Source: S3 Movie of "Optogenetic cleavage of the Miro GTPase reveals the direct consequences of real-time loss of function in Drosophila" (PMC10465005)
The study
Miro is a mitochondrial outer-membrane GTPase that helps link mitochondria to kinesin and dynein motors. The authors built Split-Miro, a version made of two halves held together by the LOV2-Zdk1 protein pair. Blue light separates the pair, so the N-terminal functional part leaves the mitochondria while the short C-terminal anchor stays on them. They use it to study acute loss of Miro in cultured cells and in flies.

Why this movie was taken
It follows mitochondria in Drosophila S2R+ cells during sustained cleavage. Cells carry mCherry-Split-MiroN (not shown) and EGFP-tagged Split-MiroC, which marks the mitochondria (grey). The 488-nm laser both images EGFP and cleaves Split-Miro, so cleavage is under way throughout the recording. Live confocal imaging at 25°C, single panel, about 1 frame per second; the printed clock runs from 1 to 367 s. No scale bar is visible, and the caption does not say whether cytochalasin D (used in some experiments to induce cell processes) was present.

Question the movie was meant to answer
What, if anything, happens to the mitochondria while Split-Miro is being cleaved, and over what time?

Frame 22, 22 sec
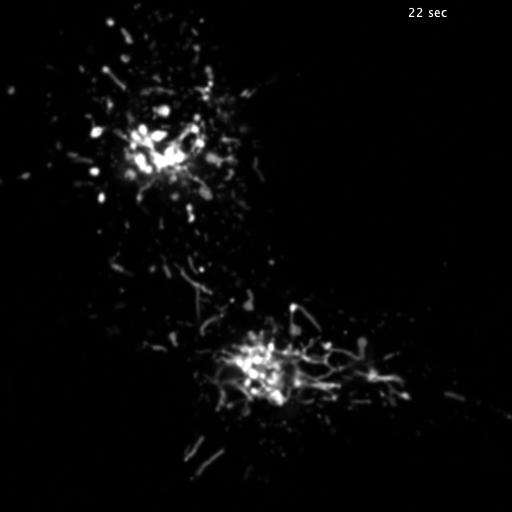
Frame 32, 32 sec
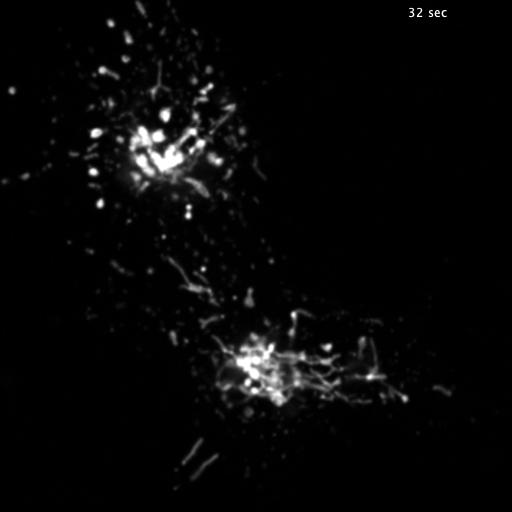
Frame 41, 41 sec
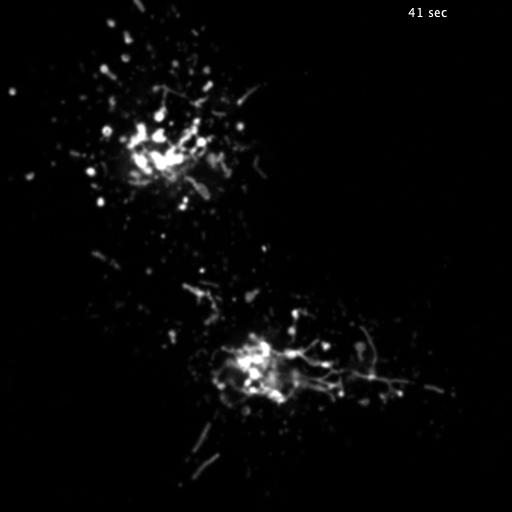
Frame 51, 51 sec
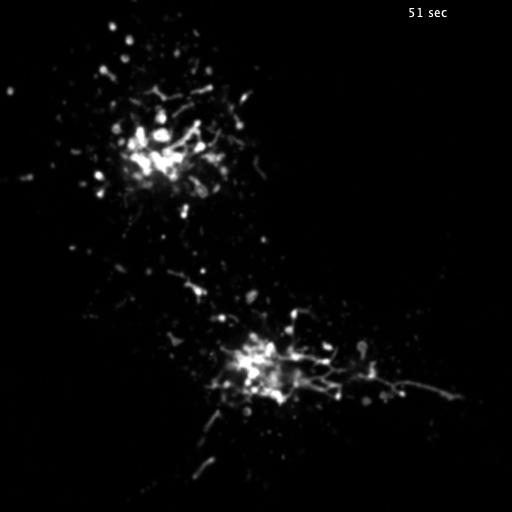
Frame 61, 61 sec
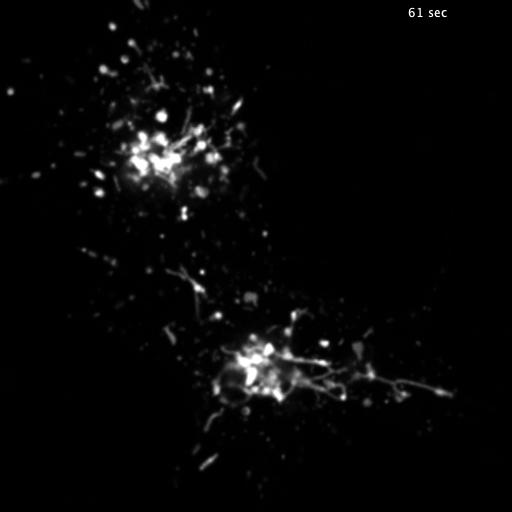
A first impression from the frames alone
A two-bead mitochondrion stays paired for almost three minutes, turning as a unit without visibly dividing or merging. The frames show a V-shaped mitochondrion fold into two touching beads by about 21 s. A doublet is still there at 189 s, and its axis turns from pointing away from the cell centre to oblique to sideways. Ordinary fission normally separates the daughters, and membrane relaxation should merge beads into one sphere, so a stable tumbling dumbbell is unexpected. Inference: this could be an arrested constriction, two inner-membrane compartments inside one outer membrane, or two mitochondria held by a tether. Losing motor pull might remove the force that normally finishes separation. The label marks only the outer membrane, so the neck is not resolved.

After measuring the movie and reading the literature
A two-bead mitochondrion that stretches, blends and re-forms
After Miro was cut, one mitochondrion that had rounded into two beads was followed for nearly three minutes while it was pulled apart and came back twice, blended into one short body and became two beads again, so it was not a stable pair.

Miro holds mitochondria to microtubule motors. When Split-Miro is cut by blue light, the tubular network in these fly cells retracts into rounded bodies within three minutes, as the source paper reports and plots. The first reader singled out one pair of beads below the central mass of the upper cell, seemingly stable from 21 to 189 s, and proposed an arrested division, two inner compartments or a tether.

The decisive tests cannot be run here. There is no photoactivation of one lobe, no depth, no matrix label and no Drp1. Everything below concerns one object.

Frame-by-frame tracking shows that it is very probably the same object from about 20 to 197 s. It begins as a ring-shaped mitochondrion, opens briefly into a T and becomes two beads. Steps stay under 5 pixels. It dims by more than half at 161-172 s while bright neighbours do not, with no competing body within 15 pixels, so it probably left the focal plane.

The pair was not stable. Two beads were resolved in 85 of 88 frames at first, but in only 2 of 47 between 119 and 165 s, when it was a short turning rod or oval; they returned from 173 s. In two of two episodes the beads were pulled apart, to more than 10 pixels, and came back to about 7 within seconds. A neck is clear in the first episode and barely above off-axis signal in the second.

Results also count against an open neck. During the second episode the upper bead's share of label fell from 0.49 to 0.24, yet the lower bead gained only about 35% of what the upper lost and the total fell 19%. Defocus may explain most of that. Tilt could explain part of the missing waist, and fission followed by refusion near 112-116 s is not excluded.

I favour a single beaded mitochondrion with a waist that comes and goes (about 65%). A fixed, arrested neck fits only if the waist loss is a tilt effect. Inner compartments remain possible and untested.

Persistent doublets occur in the second cleavage movie and not in the one wt-Miro movie, where the detector recovered 30 of 36 injected copies. This reflects the rounding that the paper already shows; no recoil was seen in the one S4 pair viewed. The figures I opened (Figs 2, 3, S1, S3, S4, S6) do not measure doublets. Reversible beading without division is known, nearest in PMC5472732. What remains is a single new example, of modest interest.

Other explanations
1. Fission near 112-116 then refusion. For: faintest bridge, total signal drops, lobes then blend. Against: bridge visible by eye at 109-114; return within about 8 s. About 25%; not excluded.
2. Tilt and z motion of an otherwise constant doublet, so that the waist never closed. For: the total halves at 161-172 just after the compact phase; projected axis swings. Against: total is near its usual value (about 16k) during most of 119-160 and the body remains elongated (axis ratio up to 2.1) in many frames with no waist, where a tilted dumbbell should look short. About 25% for the waist loss; would restore part of the reader's claim.
3. Arrested constriction with a fixed neck. For: 85/88 frames resolved at 20-107. Against: later waist loss, unless rival 2 holds. About 10%.
4. Two inner compartments in one outer membrane. Compatible and untestable; a refinement rather than a competitor.
5. Two organelles on a tether, or chance neighbours. For: joint motion and recoil would fit a tether. Against: one ring origin. About 10%.
6. Different pairs at different times (reader's refutation). Against: checks. Under 5%.
7. Light-induced pearling. Against: wt-Miro cells under the same 488 nm keep their shape in Fig 3A-C and S5. A contribution is possible.
Percentages overlap (rivals 2 and 4 can hold together with a single connected body).

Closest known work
Nearest: PMC5472732 (opened by passages): spontaneous, repetitive, reversible beads-on-a-string constriction of the inner compartment in neurons and several cell lines, prolonged by DN-Drp1 and independent of the outer membrane. Same: reversible bead shape that need not divide. Differs: matrix label, long mitochondria, no acute Miro loss. What is left as new: the same kind of behaviour seen with an outer-membrane label in one rounded mitochondrion during acute Miro cleavage, with two reversed pull-aparts.
PMC13627768 (opened by passages): review of reversible pearling; says the Miro1 transfer studies it cites did not record pearling.
PMC11853634 (opened by passages): light-induced reversible pearl-necklace mitochondria when fission is reduced, in fibroblasts with red dyes.
PMC12215465 (opened by passages): stable Dnm1 constrictions with connected outer membranes in yeast.
PMC3359327 (opened by passages): fission followed by fusion within tens of seconds is frequent in HeLa and MEF; fits rival 1.
PMC7478960 (abstract only): KIF5B-driven tubulation via Miro1.
PMC10465005 (source): general rounding and collapse.

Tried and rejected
Repeated frames: none, minimum inter-frame difference 1.1 grey levels. Object swap in the dimming: not supported. Whole-field bleaching or focus as the cause of dimming at 161-172: two bright neighbours did not dim. My first statement that summed label is conserved during the label shift: withdrawn after the saturation-censored refit (total falls 19%, lower lobe gains 35% of the loss). My first doubt that the detector could see a doublet in S5: answered by injection, 30 of 36 recovered. Lobe share as a mere by-product of spacing: not supported, share 0.50 at 12.5 px (72-75) but 0.31 at 7.3 px (117-119). Fit after frame 198 locks onto the central mass: discarded.

